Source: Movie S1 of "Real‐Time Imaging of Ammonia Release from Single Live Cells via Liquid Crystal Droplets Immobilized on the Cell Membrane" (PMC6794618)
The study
The authors fill polymer microcapsules with a doped nematic liquid crystal (E7 with PBA) to make droplets of about 2–3 µm, place them on cultured human cells in microfluidic channels, and use them as optical sensors of ammonia. The outer capsule layer carries amino groups, intended to bind the negatively charged cell membrane.

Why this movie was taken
It is one of two movies, for the stages before and after immobilization. This one is the "before" stage: droplets have been injected into a channel (100 µm high, 700 µm wide) containing adherent cells. The protocol then allows 10 min for attachment, followed by a wash. Single greyscale panel, apparently transmitted light; no fluorescent marker is described. The cell line is not stated (the study uses HUVEC, Caco-2, U87 and MCF-7). Frame interval and the length of the red scale bar are not given. The text across the top is a screen-recorder watermark.

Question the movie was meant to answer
How do the droplets behave relative to the cells at this stage?

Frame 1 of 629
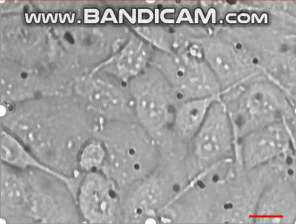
The system is a layer of living human cells and the liquid crystal droplets just added above it. Cells of this kind release ammonia largely by stripping nitrogen from glutamine and other amino acids. The droplets are meant to sense it at the cell surface: ammonia raises the local pH, and the acidic dopant PBA probably loses its proton at the droplet interface and reorients the liquid crystal. That requires the droplet to stay on one cell, so its amino-rich shell should be held electrostatically by the negatively charged glycocalyx and membrane. This movie probes the step before that hold is established.

The cells look attached and mostly well spread, meeting along thin borders, with some drawn into narrow, refractile processes; one compact, rounded cell may be dividing or loosely attached. The small bright granules within them are probably lipid droplets or vesicles, with nucleoli possible in places. The dark spheres, some paired, are most likely the sensors. They lie over cell bodies and borders alike, with no obvious preference. Some are crisp and others blurred, so they occupy different heights, consistent with many still settling through the medium. One frame cannot separate bound droplets from those merely resting or drifting; their motion will.

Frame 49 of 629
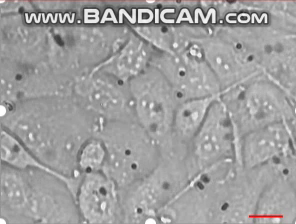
The droplets are mostly not yet captured: residual flow in the medium carries them across the cells while the cells hold their shape and borders. Most shift in the same direction, and speed appears to depend on height. The blurred ones, probably higher in the medium, travel about two to three droplet diameters. Most crisp ones creep a diameter or less, as expected where flow slows toward a surface. Two crossed a refractile cell border without being held there, and another slid off a bright intracellular granule, so these droplets lie outside the cells, above the membrane.

A few crisp singles and a doublet beside a thin process barely move; they may be loosely tethered by their amino-rich shells, or simply resting in the slowest fluid. Another droplet has drifted up to that doublet, while a second doublet turned as it crept, so it is not rigidly anchored. Sideways transport is clear here; settling, suggested earlier, is not yet demonstrated.

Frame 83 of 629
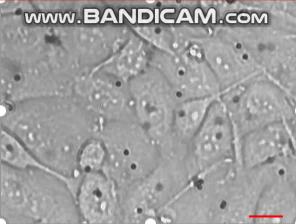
The droplets are still being carried in the same direction by slow flow, but a few are now coming down toward the cells. Over the cell beside the long refractile border, one droplet drifted nearly two diameters and went from blurred to distinct while the cell's granules stayed equally sharp. Its height therefore probably changed rather than the focus, giving the first support for the settling left open earlier.

Sharpness alone does not predict capture: of two neighbouring crisp droplets, one stayed put while the other travelled nearly a diameter. The still one may have made contact through its amino shell, though simple resting remains possible. Beside the thin process, the doublet held its place and orientation as a second dark group slid up against or over it, with a fainter member now over the process. This could be adhesion or just overlap at different heights.

The cells kept their shape and borders, with no visible response to the droplets.

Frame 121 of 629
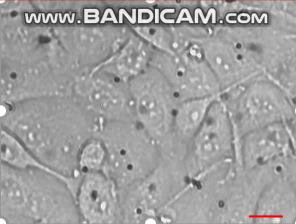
Flow is still carrying most droplets across the cells, and the sites of apparent capture are proving selective. At the thin process, the faint droplet that overlapped the doublet has moved on past the process and darkened. At least that member was passing over, not bound, which favours the overlap reading. A second dark droplet has slid about a diameter across the doublet and still overlaps it, while the doublet itself has hardly moved. Only the doublet therefore looks retained, and whether the other touches it is not yet decidable.

Over the upper cell, one droplet of a neighbouring pair has not moved while its partner slid about a diameter. This makes the still one the best candidate for a tether, though local shelter from flow could also hold it. Elsewhere an elongated doublet turned until it looked round, probably end-on, so it can still pivot.

Some droplets became darker as they drifted, in keeping with settling, but one faded over bright granules, so descent is not uniform. Several crisp droplets strayed off the flow axis, possibly by Brownian motion. The cells show no visible response.

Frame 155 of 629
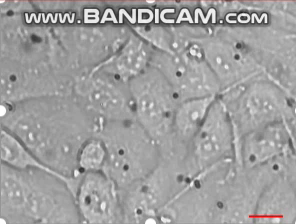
Capture is still confined to a few droplets, and the doublet beside the thin process now looks like a truer example because its neighbours have left it. The dark droplet overlapping it separated and slid about a diameter across the process, while the fainter one moved farther downstream. Their clustering was passage at different heights or a brief touch. The doublet stayed, so its amino-rich shell may be holding the membrane, though shelter beside the process could also retain it.

The still droplet of the upper pair and one near the lower end of the process also held position, so they remain candidates. Most blurred droplets travelled one to two diameters, while most crisp ones moved half a diameter or less. This fits flow slowing toward the cells, without requiring adhesion. One droplet over a granule-rich cell sharpened as it drifted, consistent with settling; others stayed blurred. The cells show no visible response.

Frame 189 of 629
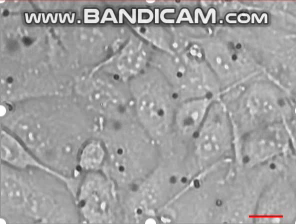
Flow still sorts the droplets into carried and retained ones, and the still droplet of the upper pair is now a stronger candidate for a tether. A blurred droplet, probably higher in the medium, passed across it from one side to the other, about two diameters, without displacing it or being caught. Fluid above is therefore moving, although the layer next to the membrane could still be sheltered. The doublet beside the thin process, the droplet near that process's lower end and a few crisp singles over the central cells also stayed within a fraction of a diameter. Electrostatic contact through the amino shell probably holds some of them.

Cell borders are not automatic traps: one droplet slid off a junction where several borders meet. Another, over a granule-rich cell, sharpened as it moved about a diameter, and one reaching a nearby border darkened, both consistent with settling. Neither has stopped, so approaching the surface is not yet binding. The cells show no visible response.

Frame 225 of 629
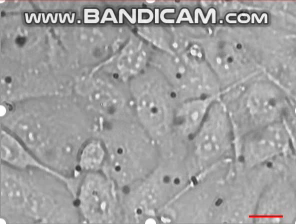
Contact with the cells remains weak and reversible: even droplets that stay in place can still pivot. Over the cell below the thin process, a compact, round droplet opened into a tilted doublet while its centre hardly moved. It was therefore probably a pair seen end-on that has now tipped over, perhaps hinged on one amino-shell contact, although slow fluid near the membrane could also let it turn in place. The doublet on the thin process also turned and crept about half a diameter, which weakens my earlier reading of it as firmly held.

The still member of the upper pair, the droplet near the process's lower end and one central single remain the best tether candidates; their neighbours slid half to one diameter. Blurred droplets travelled farthest, about one and a half diameters, so flow persists above. Two others, one over the granule-rich right-hand cell and one beside the lower central cells, darkened and sharpened as they drifted, supporting continued settling. The cells show no visible response.

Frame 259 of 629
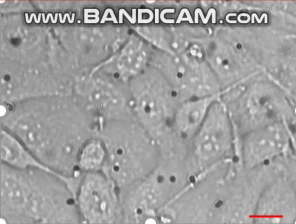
The droplets remain divided between a carried majority and a small retained set, so capture is partial and probably still weak. The still member of the upper pair, the droplet near the thin process's lower end and several crisp singles over the upper and central cells show no downstream drift, while the upper member's partner slid nearly a diameter. Retention over such different parts of the layer makes sheltering at one special spot less likely, and amino-shell contact with the membrane is plausible, but slow near-wall fluid still fits too.

The doublet on the thin process again crept and turned slightly, suggesting a loose hold. The one below kept its place and tilt.

Borders still do not stop droplets: one glided more than a diameter along a border over the right-central cells. Another passed over that neighbourhood's bright granule and dimmed it, confirming it lies in the light path above the cell. A blurred droplet over the right-hand cell moved about two diameters, the fastest seen here. The cells show no visible response.

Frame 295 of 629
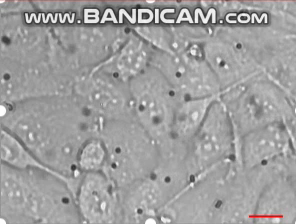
Capture remains limited to the same small set of droplets, and flow above the cells shows no clear slowing. The still member of the upper pair, the droplet at the thin process's lower end, a single beside the upper granule-rich cell and the tilted doublet barely moved. The doublet on the process also held its place this time, so its loose hold has not given way. Some shell contact with the membrane probably contributes, but slow near-wall fluid still fits.

Blurred droplets travelled about two diameters. Two emerged past a short refractile process, and another uncovered a bright granule inside a cell, which confirms that its dimming was overlap rather than a cellular change. One droplet slid a diameter along a central border to its tip, becoming rounder and darker, so this border guided or merely lay beneath it without stopping it.

Of two droplets over the granule-rich right-hand cell, one faded while drifting, again showing that descent is not uniform. The cells show no visible response.

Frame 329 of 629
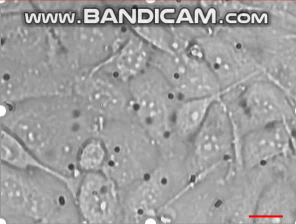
The carried and retained droplets stay separate, and a cell border again fails to capture: the droplet that had reached the tip of the central border slid off it by about a diameter, coming to lie close beside a slower crisp droplet. Its earlier stop there was therefore passage, not binding. The partner of the upper pair also moved nearly a diameter, uncovering a granule in the cell, while the still member stayed put. So did the droplet at the thin process's lower end and the tilted doublet, and the doublet on the process held for a second interval, so its shell contact may be firmer than its earlier creeping suggested.

The blurred group over the granule-rich right-hand cell drifted about one and a half diameters and resolved into a short chain, consistent with descent. A round droplet over the lower left cell became elongated, probably a doublet tipping out of its end-on view.

Blurred droplets that had earlier drifted over the upper single are now crossing a refractile body at an upper border. They dim its bright contents one part after another, which is shadowing from above rather than any rearrangement inside it. The surrounding cells did not visibly respond.

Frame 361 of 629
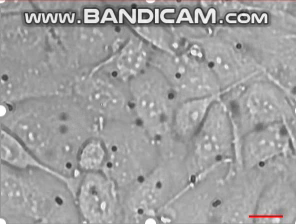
Flow still carries the upper droplets past the retained ones, and contact between droplets does not make them stick in place. Over the upper-central cell, a fainter, probably higher droplet drifted onto a crisp one until the two overlapped, yet the crisp one stayed put. That is sliding overhead so far, and whether they have joined is not yet decidable. The still member of the upper pair, the doublet on the thin process and the droplet at its lower end also held, while the tilted doublet turned and crept slightly. Another crisp droplet shifted slightly upstream, so Brownian motion probably rivals flow near the membrane.

The droplet at the process's upper end slid off about a diameter, exposing its bright tip, so that process did not hold it. Two blurred droplets travelled two diameters together, keeping their spacing.

The dark, blurred shapes have left the refractile body, whose bright contents look as they did before, so it did not catch them either. The right-hand chain blurred again, weakening my descent reading. The cells show no visible response.

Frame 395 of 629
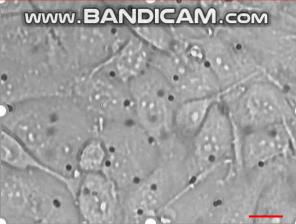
Flow now resolves the encounter I left open: the fainter droplet that had overlapped the crisp one over the upper-central cell emerged on the downstream side, about one and a half diameters away, while the crisp one hardly moved. They had not joined; this was passage overhead, so a droplet near the membrane does not capture those above it.

The two blurred droplets over the left-hand cell no longer keep pace. The lower one became fainter and went farther, about two diameters against one and a half, as expected if it rides higher in faster fluid. Another droplet over the central cells blurred as it drifted, again showing that descent is not uniform.

The still member of the upper pair, the droplet at the thin process's lower end and the tilted doublet held. The doublet on the process turned to lie more along it without leaving, so its shell contact, if real, probably acts as a pivot. The cells show no visible response; a droplet sliding off merely exposed a granule.

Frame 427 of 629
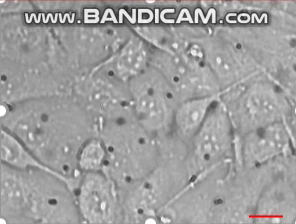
Flow still dominates, and it is still bringing in droplets: new blurred ones have appeared over the right-hand cells, upstream, so the supply above the layer is not exhausted. Most blurred droplets travelled one to two diameters. One crossed the angled border where the triangular central cell narrows, and another moved from over the lower granular cell onto its border. Both darkened, consistent with settling, but neither is yet shown to have stopped.

The still member of the upper pair, the droplet at the thin process's lower end and both doublets near that process kept their places, while the pair's partner slid most of a diameter toward the refractile body. The lower-left doublet swung to a new angle as it crept, so it is at most loosely held. A few singles looked stretched, but one rounded up again, so I would not count them as doublets. Shell contact remains plausible for the retained few. The cells show no visible response.

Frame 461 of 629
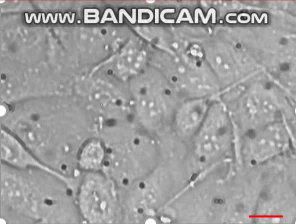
Both border arrivals I left open have now moved on, so a cell edge at most delays a droplet. The one at the narrow tip of the triangular cell lingered, then slid about two diameters inward and now dims that cell's large bright granule. It looks fainter there, so its earlier darkening was probably overlap with the dark border rather than settling. The one at the lower granular cell's border slid off by about a diameter. Probably the shell's amino groups never came close enough to the membrane to bind, or a weak contact gave way to flow.

Blurred droplets elsewhere drifted about one to two diameters, and more are entering from upstream. The still member of the upper pair, the droplet at the thin process's lower end and the doublet on that process held, as did the tilted doublet, which now shows pale-centred rings. Slow and still droplets over many cells are paling together while the outlines of the thicker cells darken, so a small shift of the focal plane explains this better than any change in one droplet's height or liquid crystal. From here on, sharpness is a weaker guide to height. The cells show no visible response.

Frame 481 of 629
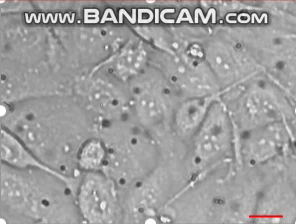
Flow is still carrying the upper droplets at a similar pace: most blurred ones travelled about one diameter in this shorter interval, so there is no sign that the medium has come to rest. Near the membrane, movement is slower and less directed. Many crisp droplets crept half a diameter or less, and one beside the rounded granular cell shifted slightly upstream, so Brownian motion probably competes with weak near-wall flow there.

The still member of the upper pair kept its place but now shows a paler centre. So do a slow single beside the upper granule-rich cell, the droplet at the thin process's lower end and both doublets near it. A change shared by droplets on such different cells follows the shifted focus, and it cannot be read as an ammonia response. All of these but the slow single held, which keeps shell contact plausible.

The droplet over the triangular cell's granule moved about a diameter and darkened, and another below it darkened as it drifted, consistent with settling but not binding. The cells show no visible response.

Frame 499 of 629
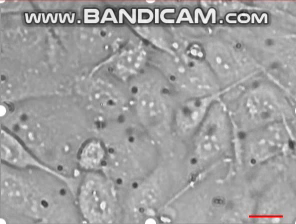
Flow still carries the upper droplets over a small, unchanged set of retained ones. Most blurred droplets moved downstream by about half to one diameter between one refreshed image and the next, the same pace as before, so the flow is steady rather than dying away.

Over the triangular cell, one droplet slid off the large bright granule, which regained its brightness: the dimming was overlap, not a change inside the cell. Its neighbour moved off the border and looks more distinct, while one over the upper right-hand cell faded, so height changes may still go both ways. A dark droplet has also entered from upstream, so supply continues.

The still member of the upper pair, the doublet on the thin process, the droplet at its lower end and the pale-centred doublet held as neighbours passed. The doublet on the process has become faint and striped, part of the paling that the still and slow droplets share. Weak contact between amino shells and the negatively charged membrane probably helps hold them, though slow near-wall fluid remains possible. The cells show no visible response.

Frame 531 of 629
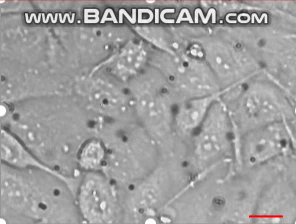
Flow keeps carrying the droplets over and off individual cells, so being above a cell does not mean being bound to it. Over the triangular cell, the droplet that had uncovered the granule crossed to the cell's opposite edge, about two diameters. Its neighbour followed and faded, which weakens the settling I inferred from its sharper look. Another blurred droplet drifted about two diameters from the adjoining cell onto their shared border. Both look darker at these edges, but the dark borders beneath could account for that.

Over the central cell, a blurred droplet gained slightly on a crisp one as both slid a diameter or more, in keeping with faster flow higher up.

The still member of the upper pair, the droplet at the thin process's lower end, the pale-centred doublet and the faint, striped doublet on the process all held. At the flank of the rounded granular cell, a droplet that had crept there from over the central cells did not advance this time. Its shell may have met that cell's side, or it may merely be lodged against it. The cells show no visible response.

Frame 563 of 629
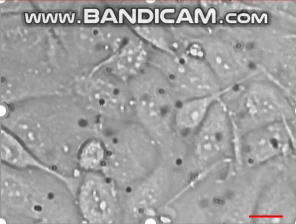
Flow carries the droplets past the borders where they had darkened, so a cell edge again fails to bind them. The one at the far edge of the triangular cell and the one on that cell's border with its neighbour each slid off by nearly two diameters and paled. Much of their earlier darkness was therefore overlap with the border, and a third droplet now looks darker as it reaches the triangular cell's edge. Another moved about two diameters from the top of the upper granule-rich cell to its refractile process; whether it stops there is open.

At the pale-centred doublet, a faint droplet now lies downstream while the doublet looks narrower. Probably that droplet was passing overhead, so part of the earlier rounded look was overlap rather than tilt.

The still member of the upper pair, the doublet on the thin process and the droplet at its lower end held, compatible with amino-shell contact or slow near-wall fluid. The upper pair's partner slipped about half a diameter. The cells show no visible response.

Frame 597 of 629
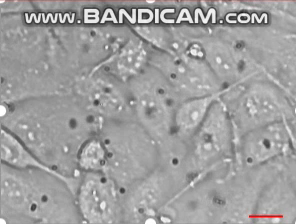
Flow still carries the droplets off every border they reach, so contact with a cell edge remains passage rather than capture. The droplet I left open at the upper granule-rich cell's refractile process slid off by nearly two diameters. The one at the triangular cell's edge moved off by more than one and paled, again pointing to overlap with the border.

The pale-centred doublet supports the overhead reading: the faint droplet downstream moved on by one to two diameters, and a second faint one drifted onto the doublet, which stayed put. A blurred droplet likewise slid onto the still member of the upper pair, which barely moved; whether they join is open.

The droplet at the thin process's lower end and the one at the rounded granular cell's flank also held, probably helped by weak amino-shell contact, though slow near-wall fluid still fits. The doublet on the thin process now shows only as a diffuse, rounder shadow with another faint droplet close upstream, so its hold can no longer be followed clearly. The lower-left doublet swung and crept, so it is not fixed. The cells show no visible response.

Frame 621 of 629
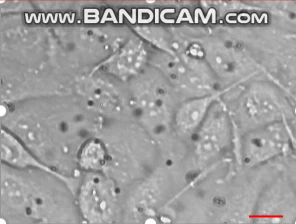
Flow again carries the upper droplets past the lower ones, and it settles both overlaps from the last note. The blurred droplet emerged downstream of the still member of the upper pair, by about two diameters, while that single stayed put. The faint droplet over the pale-centred doublet likewise moved on and left the doublet in place. Neither pair had joined, so contact seen from above was only different heights in the same light path.

Droplets over the central and triangular cells slid off bright granules, which regained their brightness. The one leaving the triangular cell's granules now darkens at that cell's edge, as others did before moving on. A crisp droplet slid over a diameter onto the rim of the rounded granular cell; whether it stays is open.

The still member of the upper pair and the droplet at the thin process's lower end held, while the pair's partner slipped about a diameter. Over the doublet on the process lies a larger, darker shadow, probably a passing droplet above it, so whether the doublet is still held cannot be seen. Weak amino-shell contact may retain the others, but without a wash, slow near-wall fluid is not excluded. The cells show no visible response.

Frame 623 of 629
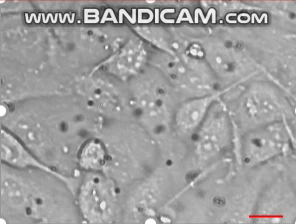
The system did not visibly change over these two frames: every droplet, including the blurred ones that flow has been carrying fastest, sits where it did, and the cells keep their borders and granules. Because carried and retained droplets stand still alike, this is not arrest or binding; the recording advances in held steps, and the interval is probably too short to contain a new image.

The crisp droplet at the rim of the rounded granular cell and the one darkened at the triangular cell's edge therefore stay open, since their stillness here says nothing about contact between the amino shell and the membrane. The same caution applies to the still member of the upper pair, the doublet on the thin process and the droplet at its lower end, whose case for a tether rests on the longer intervals when their neighbours moved past.

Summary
Living cells release ammonia, largely from amino-acid metabolism, and these droplets can report one cell's output only if their amino-rich shells stay on its negatively charged surface. The movie shows the stage before that hold is secure. At frame 1 the droplets lie outside an attached cell layer at several heights. Through frame 623 slow flow carries most of them in one direction, and it does not weaken: the fastest move about one droplet diameter per refreshed image from start to finish. Blurred, probably higher droplets often travel one to two diameters or more between notes, while crisp ones usually creep, as expected near a surface. Fresh droplets keep arriving from upstream throughout. Cell borders and processes delay some droplets but repeatedly let them go.

A few are retained. The upper single and the droplet at the thin process's lower end keep their places throughout. The doublet below the process drifted over a diameter before frame 189, then stayed. Another droplet crept about six diameters to the flank of the rounded granular cell and barely moved after frame 499. The process doublet crept and turned, and a larger shadow hides its fate by frame 621. The cells keep their overall shapes. Frame interval is unknown.

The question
Partly answered. Before immobilization, most droplets move over the cells without binding, and lying above a cell or border is not capture. Frames 1, 189 and 361 show the population shifting past stable cells. Frames 361–395 and 597–621 show droplets overlapping, then separating, so they were at different heights. The upper single stays fixed while others pass over it twice (frames 155–189 and 597–621). The doublet below the process and the droplet at the rounded cell's flank are the best candidates for arriving and then stopping.

Settling is suggested but inconsistent. The movie cannot show that retention is electrostatic: there is no wash and no uncharged-shell control, and near-wall flow is slow. It does not test ammonia sensing.

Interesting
First, the upper single and the droplet at the process's lower end hardly jiggle. Between refreshed images they wander by roughly 0.03 to 0.06 of a diameter, against about 0.1 to 0.2 for slow crisp droplets nearby. Slow near-wall fluid alone should leave some Brownian jitter, so these two are probably attached or wedged, whereas the process doublet still moved almost as freely as its neighbours. Confidence is moderate for stillness, low for its cause. A wash, faster imaging and neutral shells would test it.

Second, retention is sparse and ignores borders. The glycocalyx may be patchy, or shells may vary in charge; in T24 bladder cancer cells, heparinase efficiently prevented binding of cationic nanocapsules (PMC7775450). Confidence is moderate for the pattern, low for the cause. Heparinase or sialidase treatment and stepped flow, alongside lectin staining, could test it. The paling and rings of retained droplets after about frame 427 are probably not such a difference, because slow and still droplets paled together as cell outlines darkened, which points to a focus shift. Polarized z-stacks would check whether liquid crystal reorientation adds to it.

Third, a bright granule in the large left-hand cell shifts by about a droplet diameter between frames 1 and 121, then little, while nearby cell borders stay put. It may be a vesicle or lipid droplet moved by transport or cytoplasmic flow, so the cells are not internally static. Confidence is moderate for the movement, low for identity and for any link to droplets. Lysosome or lipid dyes, nocodazole and droplet-free controls would help.

